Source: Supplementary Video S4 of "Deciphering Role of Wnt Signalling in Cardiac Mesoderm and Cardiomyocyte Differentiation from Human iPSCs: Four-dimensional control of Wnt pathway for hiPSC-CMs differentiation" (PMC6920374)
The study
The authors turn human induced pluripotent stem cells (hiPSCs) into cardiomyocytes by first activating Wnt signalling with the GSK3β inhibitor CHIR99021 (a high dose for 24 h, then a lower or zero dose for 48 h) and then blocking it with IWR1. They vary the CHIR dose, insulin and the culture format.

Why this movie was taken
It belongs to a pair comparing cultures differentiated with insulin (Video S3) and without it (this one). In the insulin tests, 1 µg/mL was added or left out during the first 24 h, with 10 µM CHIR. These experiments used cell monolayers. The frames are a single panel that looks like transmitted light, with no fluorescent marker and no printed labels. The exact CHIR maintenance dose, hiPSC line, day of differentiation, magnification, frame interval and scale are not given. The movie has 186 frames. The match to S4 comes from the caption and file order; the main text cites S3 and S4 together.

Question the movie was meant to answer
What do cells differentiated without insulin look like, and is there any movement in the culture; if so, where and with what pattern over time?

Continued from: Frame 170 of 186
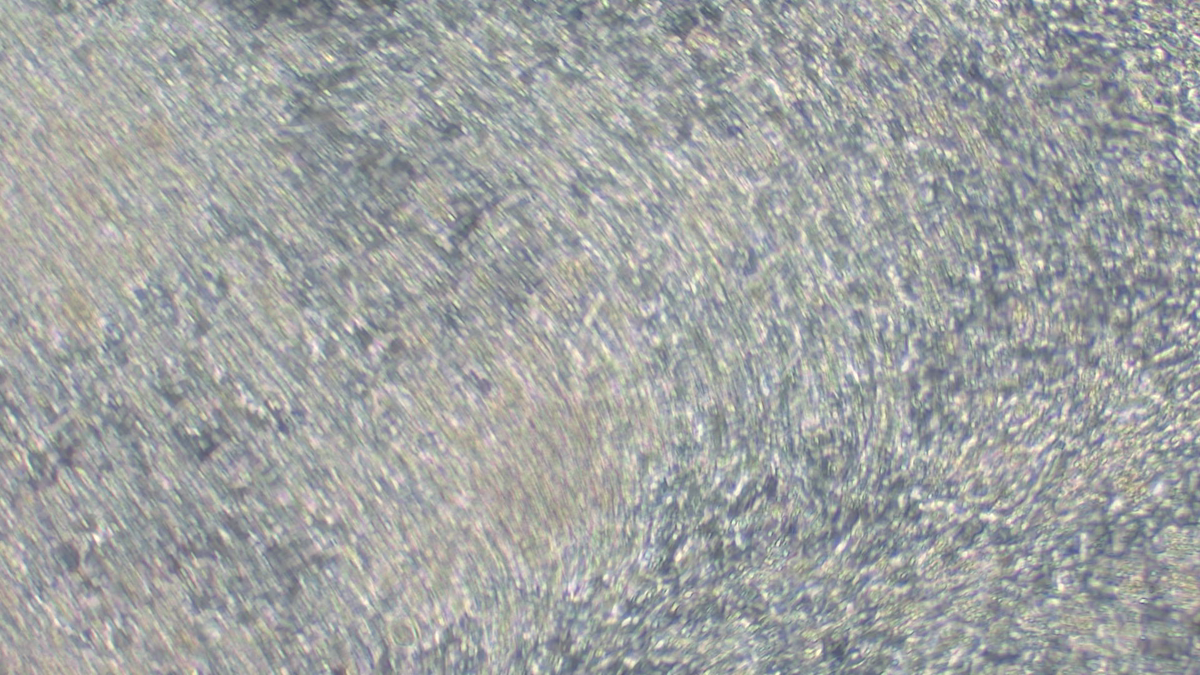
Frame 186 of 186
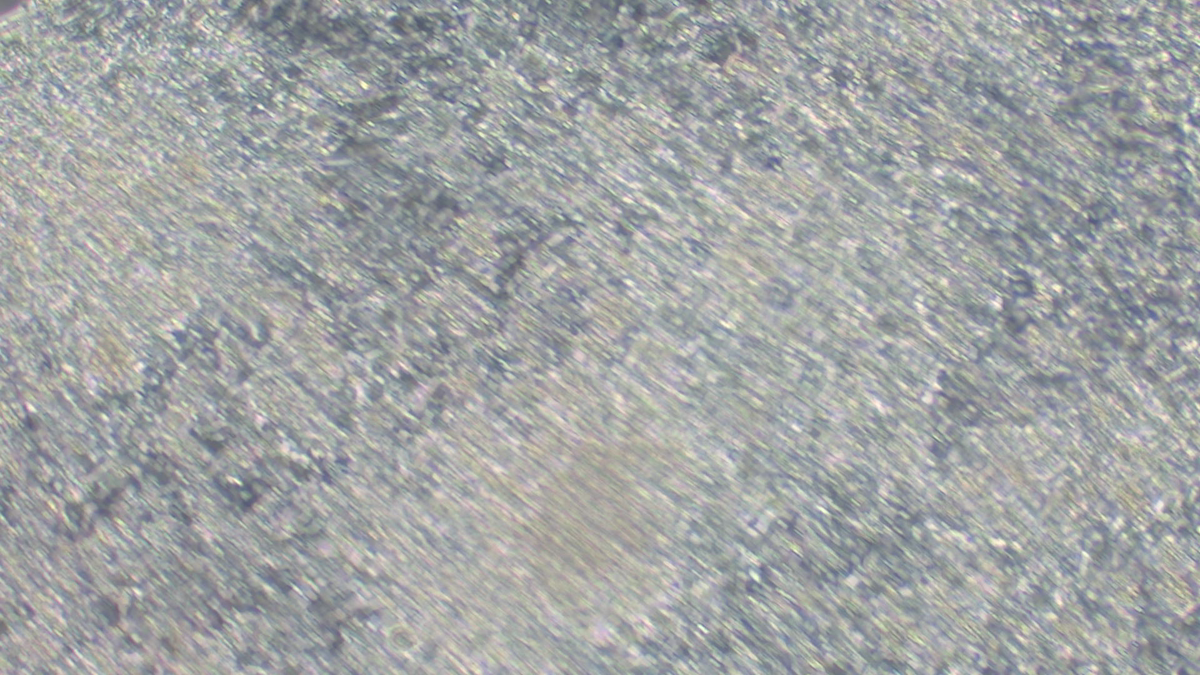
The insulin-free sheet completes one more beat: the tissue of frame 170 is back at almost the same place and stage by about 183. These 13 frames do not mean a quicker beat, because most steps here are about twice as long as the cells' smear predicts, so frames were again probably skipped. The pairing holds to the end: the short return near 175 is followed by a deeper pull near 180.

The sequence itself is unchanged. Around 175 the middle of the sheet pauses while far-end cells still finish drifting back. At 176 the originally granular cells race off as the far end lies almost still, stretching the tissue between. By 178 the outer granular margin has nearly stopped while the middle and far end are still racing, so the tissue narrows again. By 181 the granular side is well into its return as the far end only now comes to rest. The movie ends in the slow return.

The culture thus shows repeated, coordinated and elastically reversible beating with alternating deep and shallow beats, probably driven by cardiomyocytes near or beyond the granular margin, but on its own it cannot show that omitting insulin helped.

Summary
This insulin-free sheet of hiPSC-derived cells beats spontaneously. Cardiomyocytes probably shorten, pull coupled or passive neighbours along, and relax as stretched cells and matrix restore position. A quick stroke toward the originally granular territory was ending as the movie began, and mid-sheet cells returned slowly from about frame 2 to 14. Twelve further quick strokes follow, near frames 18, 31, 45, 60, 73, 90, 104, 119, 135, 147, 166 and 177. Excursions reach about a tenth of the field's width. The granular side led both reversals, with the far end usually following one to four frames later, so tissue between them was alternately stretched and narrowed.

The strokes are 11 to 19 frames apart, but frame timing is uneven: in many steps cells move twice as far as their motion smear predicts, so frames were probably skipped. Allowing for one skipped frame at each such step, all beats last about 21 original frames, varying by only some 6% on the granular side. What does vary is where beats end. Deep pulls (ending near frames 1, 32, 63, 93, 122, 149 and 180) alternate strictly with shallower ones, and full returns with short ones. Landmarks two beats apart return to nearly the same positions, without visible tearing or fatigue, and the movie ended during a return.

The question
The movie answers this partly. Its own question is met clearly: cells without insulin form a dense, continuous sheet that moves across the whole field. Frames 1 and 137 show the end of the quick stroke, and frames 11, 53 and 186 the return. Motion recurs through the whole recording with a two-beat pattern. It is regional, leading from the granular territory, and reversals that differ between regions (frames 4, 15 and 176–181) argue against stage movement.

The paired insulin culture (Video S3) also moves rhythmically, but its field is an open network with rounded gaps rather than a continuous sheet. One field of each does not establish an insulin effect. The proportion of cardiomyocytes and beats per minute also remain unknown, because there is no marker or frame interval. Much of the streaked appearance is motion smear.

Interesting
1. Beats alternate throughout. A full return precedes a shallower pull and a short return a deeper one; the far end's return point shifts by about a fifth of its excursion, though each stroke's length changes little. I am confident of the alternation but not of its cause. Calcium release may alternate, as in hiPSC-cardiomyocytes given isoproterenol (PMC11666346), or slightly alternating pauses may let slow tissue return more or less fully. Timestamped calcium and voltage imaging, with pacing at a fixed interval, would separate these.

2. Far-end cells lag by a sizeable part of the beat, roughly a tenth to a fifth. They may be passive tissue dragged viscoelastically, or cardiomyocytes that contract late; in another hiPSC-cardiomyocyte sheet, contraction began at several sites although excitation crossed it in one direction (PMC7511828). The lag is clear and its cause uncertain. Voltage mapping with and without blebbistatin, which stops contraction, would separate electrical delay from drag; troponin T staining would map cardiomyocytes.

3. A dark edge enters beyond the granular margin late in every return and is carried out again as each pull begins, so it moves with the tissue. It could be a free sheet border or dense cluster near the presumed contractile focus, where weak anchorage would permit large excursions. I have low confidence in its identity. A wider field, traction-force microscopy and staining there would test this.

